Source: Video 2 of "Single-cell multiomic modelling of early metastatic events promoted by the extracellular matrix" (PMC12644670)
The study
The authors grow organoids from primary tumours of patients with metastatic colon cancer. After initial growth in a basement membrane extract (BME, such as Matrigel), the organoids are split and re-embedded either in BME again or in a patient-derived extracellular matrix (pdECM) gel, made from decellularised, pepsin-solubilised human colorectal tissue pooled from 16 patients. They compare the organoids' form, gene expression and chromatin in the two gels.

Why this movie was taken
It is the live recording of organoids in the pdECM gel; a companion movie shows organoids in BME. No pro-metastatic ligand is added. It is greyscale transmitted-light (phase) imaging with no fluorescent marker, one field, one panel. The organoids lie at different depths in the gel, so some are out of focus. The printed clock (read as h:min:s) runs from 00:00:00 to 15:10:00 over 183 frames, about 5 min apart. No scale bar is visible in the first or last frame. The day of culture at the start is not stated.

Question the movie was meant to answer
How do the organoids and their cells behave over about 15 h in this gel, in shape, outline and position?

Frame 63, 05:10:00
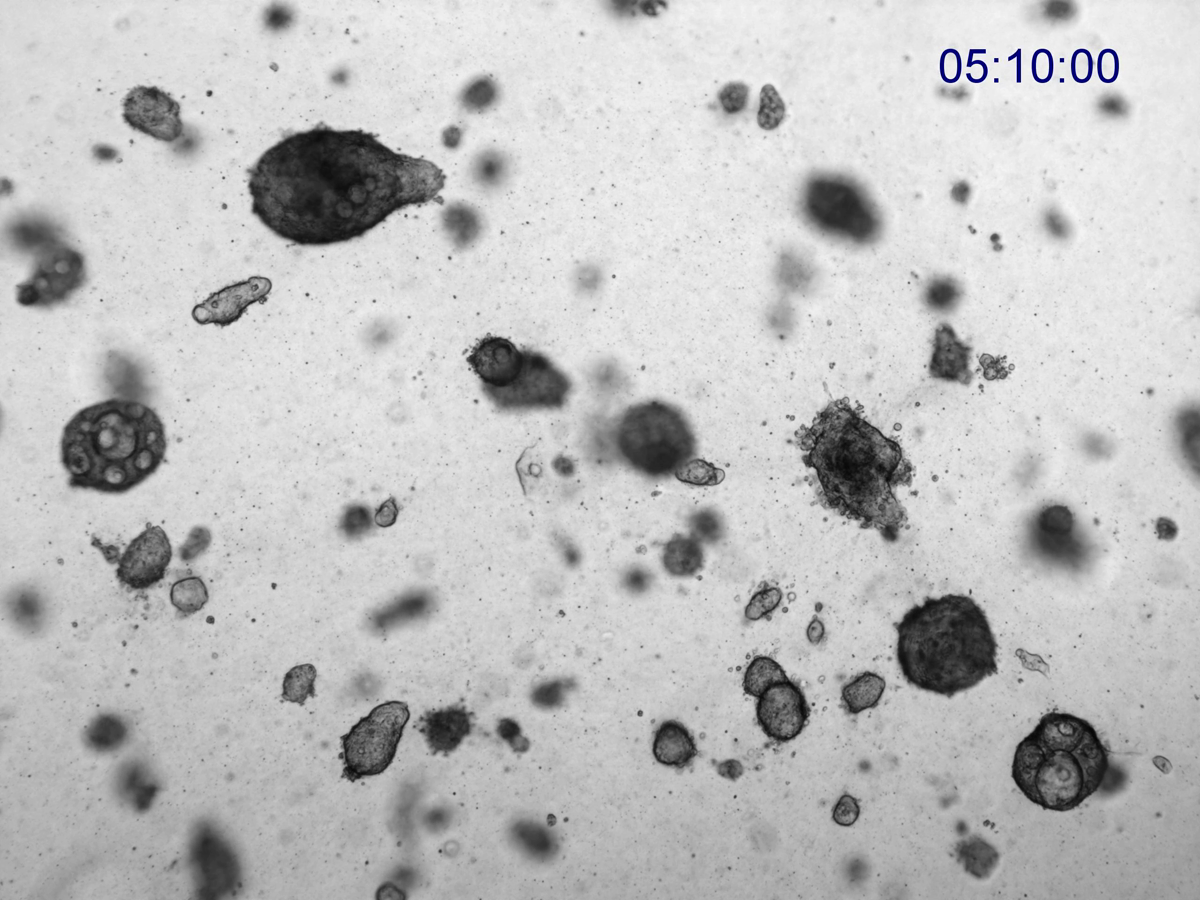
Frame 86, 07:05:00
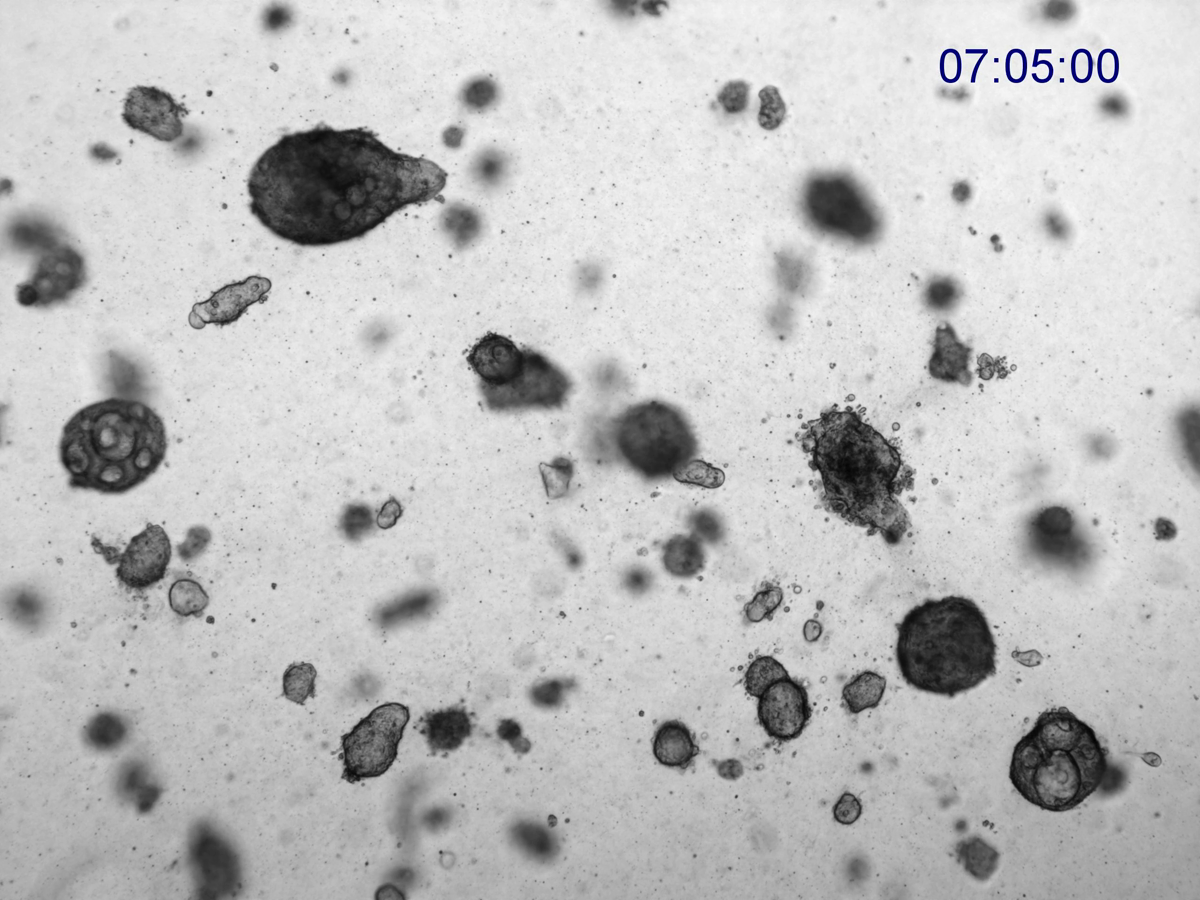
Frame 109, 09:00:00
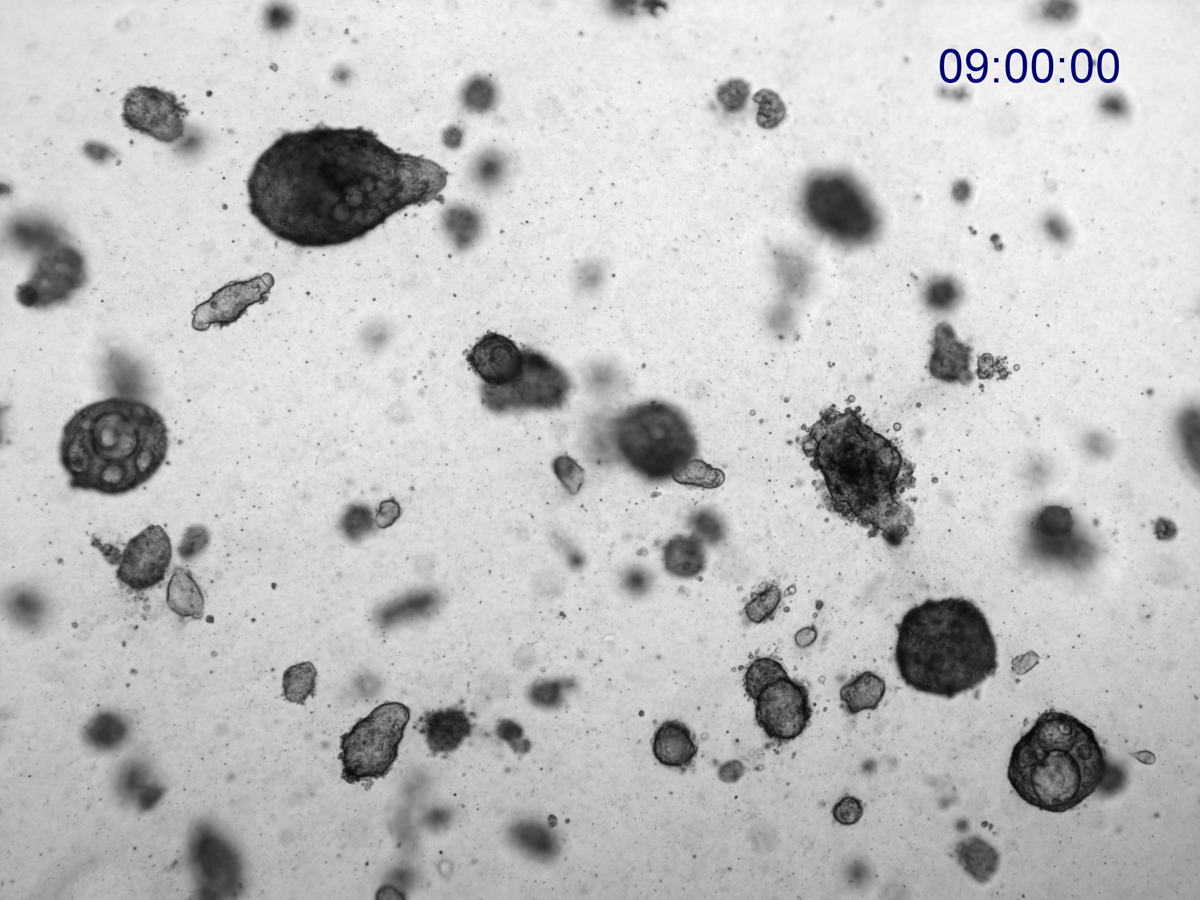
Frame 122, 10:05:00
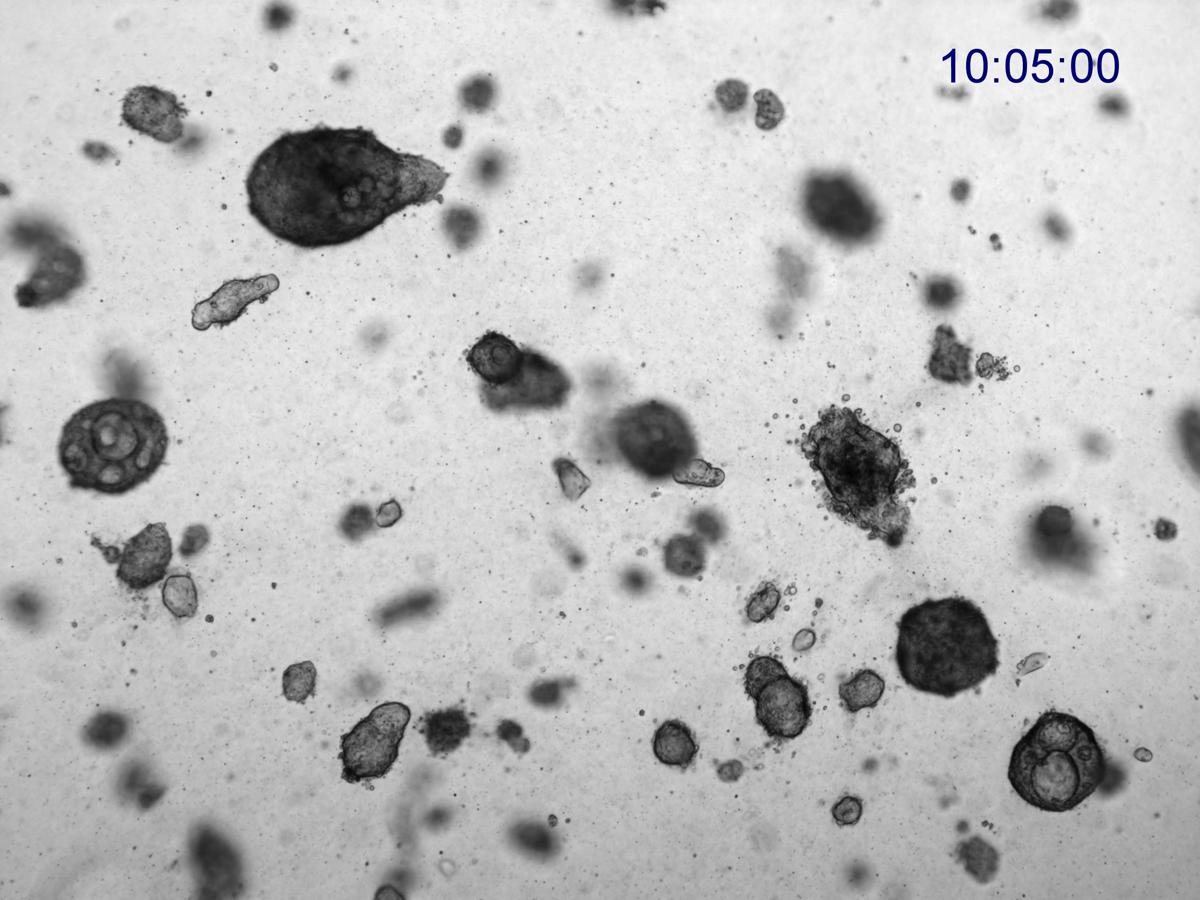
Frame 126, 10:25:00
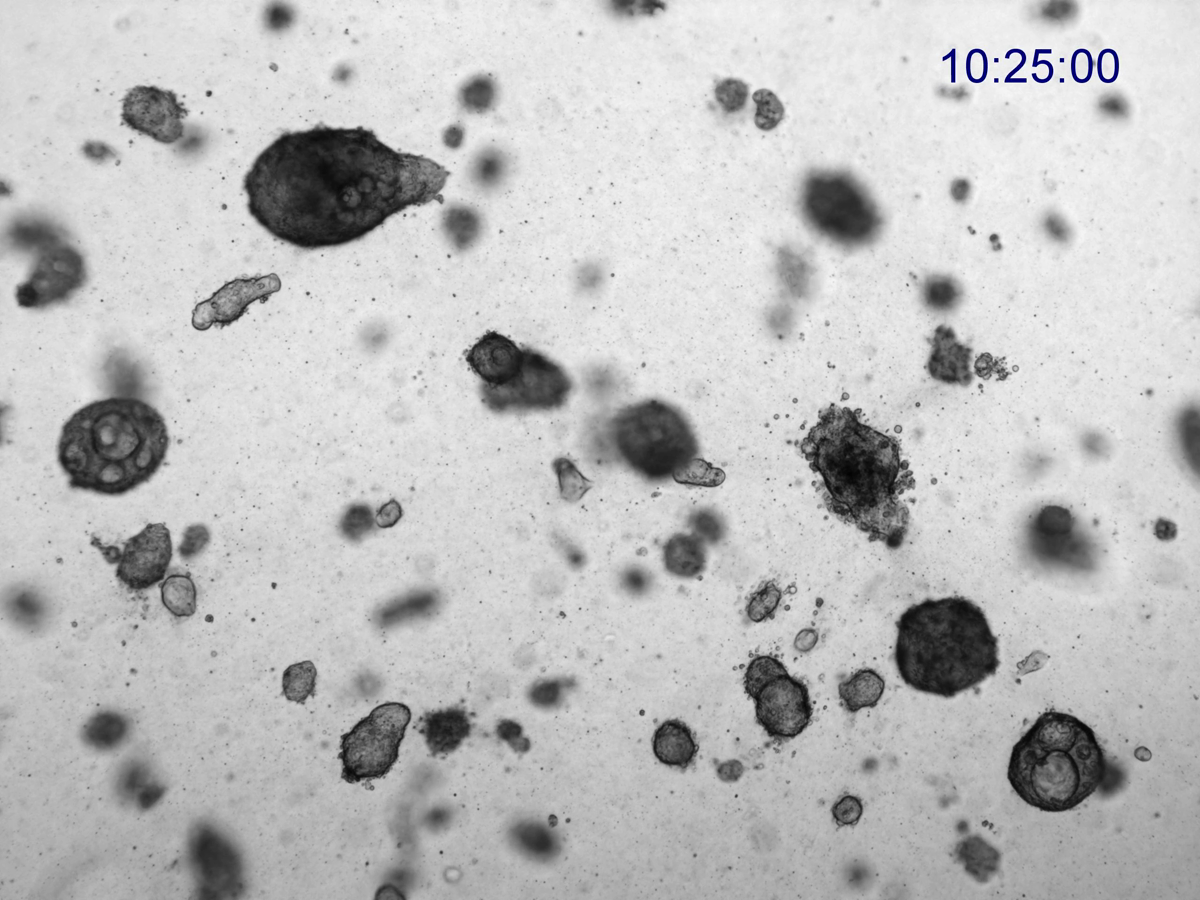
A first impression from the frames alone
A thin body leaving the ragged organoid on a long straight thread appears to drag gel specks with it. Seen (Note 8, from full-rate viewing; barely resolved on the contact sheets): one fan-fronted cell leaves the rim, loses its thread and becomes a small sphere by about 08:15. A second small body then moves out, trailing a fine thread, and two specks that had lain still travel with it almost half the dense organoid's diameter by 09:00, the fastest travel in the movie. The specks stop by about 09:30, when the thread is no longer visible. Inference: a single cell may transmit force through a matrix fibre or membrane tether, without added ligand. Rounding right after detachment suggests that the first cell's spread shape depended on its tether. Alternatives are a contaminating stromal or immune cell, a loose fibre being carried, or flow.

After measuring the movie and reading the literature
Crawling cell carries gel specks, then drops them
In one event, a thin crawling cell near a tumour organoid picked up specks lying in the gel, carried them about half an organoid's width while trailing a fine tail, then moved on and left them behind, while the surrounding gel hardly moved.

No marker, membrane dye, collagen image or inhibitor exists here, so who the cell is and what the thread is made of cannot be tested. What follows is one event, among roughly six thin bodies seen moving around the ragged organoid, some of which go back in.

The event is real. The stage is steady to 0.2 px, and body 2 can be followed from frame 97 to 116.

Body 1 is a fan-fronted cell on a thread. The thread no longer visibly reaches the organoid by 07:15-07:25, yet the cell stays elongated until about 08:00 and is a sphere by 08:15. Rounding is not immediate, so a shape held by the tether is not supported. The sphere later moves about 30 px back towards the organoid.

Body 2 meets a speck pair that had been in the gel since at least frame 26, with another speck that came from the organoid edge. The specks travel about 49 px on the cell, half the dense organoid's 101 px diameter. A straight tail trails behind and is lost by frame 110. At frame 111 the cell separates and continues; at least two specks stay behind.

The order of parts favours carriage on the cell surface: specks in front of the tail, moving with the body, stopping when the cell leaves. Gel beside the path moves about 1 px, and two of four faint specks on the path demonstrably stayed. Flow and drift are excluded, and the pair are not the cell's own vesicles.

One measurement goes against simple carriage. Before any visible contact the pair crept 6.7 px, while 13 neighbours moved at most 2.2 px. A protrusion or fibre too thin to see probably pulled on it. So the first reader's idea of force at a distance may hold for the approach, though not for the main travel. A 1 px reversal of gel motion near 08:00 is compatible with traction but too sparse to prove.

The BME movie showed no thin body in the gel among 14 viewed detector hits or in the transient map. The daily movies cannot test this.

The paper reports motile single cells and shows the fan-on-thread form in Fig. 2a; I found nothing on specks or tails. Cells clearing beads from their path are known from phagokinetic assays, and cancer cells pulling collagen at a distance has been measured. This is a single, unmarked case of known behaviours in a new setting.

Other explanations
1. Force through a matrix fibre or membrane tether for the whole travel (first reader): for, the pre-contact creep and thread loss within about 1-2 frames of the stop. Against, the specks sit ahead of the thread on the cell, and gel beside the thread hardly moves. About 0.15 for the main transport; about 0.5 for the creep alone.
2. Flow or drift: against, registration and still neighbours. <0.02.
3. Specks are the cell's own vesicles: against, the pair is in the gel from at least frame 26 and remains after the cell leaves. <0.05 for the pair. The third speck came from the organoid edge and may be cell-derived; the specks may be cell debris rather than gel material.
4. Stromal or immune cell: no marker. Against, 7 days in BME and TrypLE passage, decellularised gel. About 0.25.
5. Loose fibre being carried: against, the body changes shape, advances and continues after the drop. <0.05.
6. Body 1 rounds because its tether broke: lag 35-45 min and body 2 arrives in the same frames. Not supported; not excluded.

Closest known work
Nearest opened: PMC2195451 (passages), phagokinetic track assay: motile cells clear beads lying along their paths. Left as new: 3D patient-derived gel, an organoid-associated cell, drop-off seen live, creep of the specks before visible contact.
PMC12644670 (opened): same movie; motile and thread-bearing cells reported, specks not.
PMC9098560 (passages): bladder cancer cells pull collagen fibres (up to 7.1 um) and fibres relax after rear detachment, seen as far as 50 um from the cell for one line. Same: pull ahead of contact. Differs: fibres, no cargo or drop.
PMC4673294 (passages): single colon cancer cells leave spheroids in collagen I; no specks.
PMC6342997 (passages): cancer cells run on fibroblast protrusions in collagen; needs fibroblasts.
Not opened, abstracts only: PMC5299216 (beads moved on lamellipodia), PMC3316584 (3D traction from beads).

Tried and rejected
Nearest-neighbour tracking of the pair jumped to a faint speck at (786,376) after frame 101; replaced by listing every spot in the corridor and reading frames.
The fast-mover count (17 main, 14 BME) does not separate the gels: all 14 BME hits and several main hits are false links in or on organoids. It does recover the known event (62.5 px, straightness 0.97), but 'absent in BME' rests on viewing, not the count.
Selectivity of pick-up: dropped, since only two of four faint on-path specks could be shown to stay, and depth is unknown.
Traction map: too sparse and disturbed by the moving organoid.
No scale bar, so no micrometres.

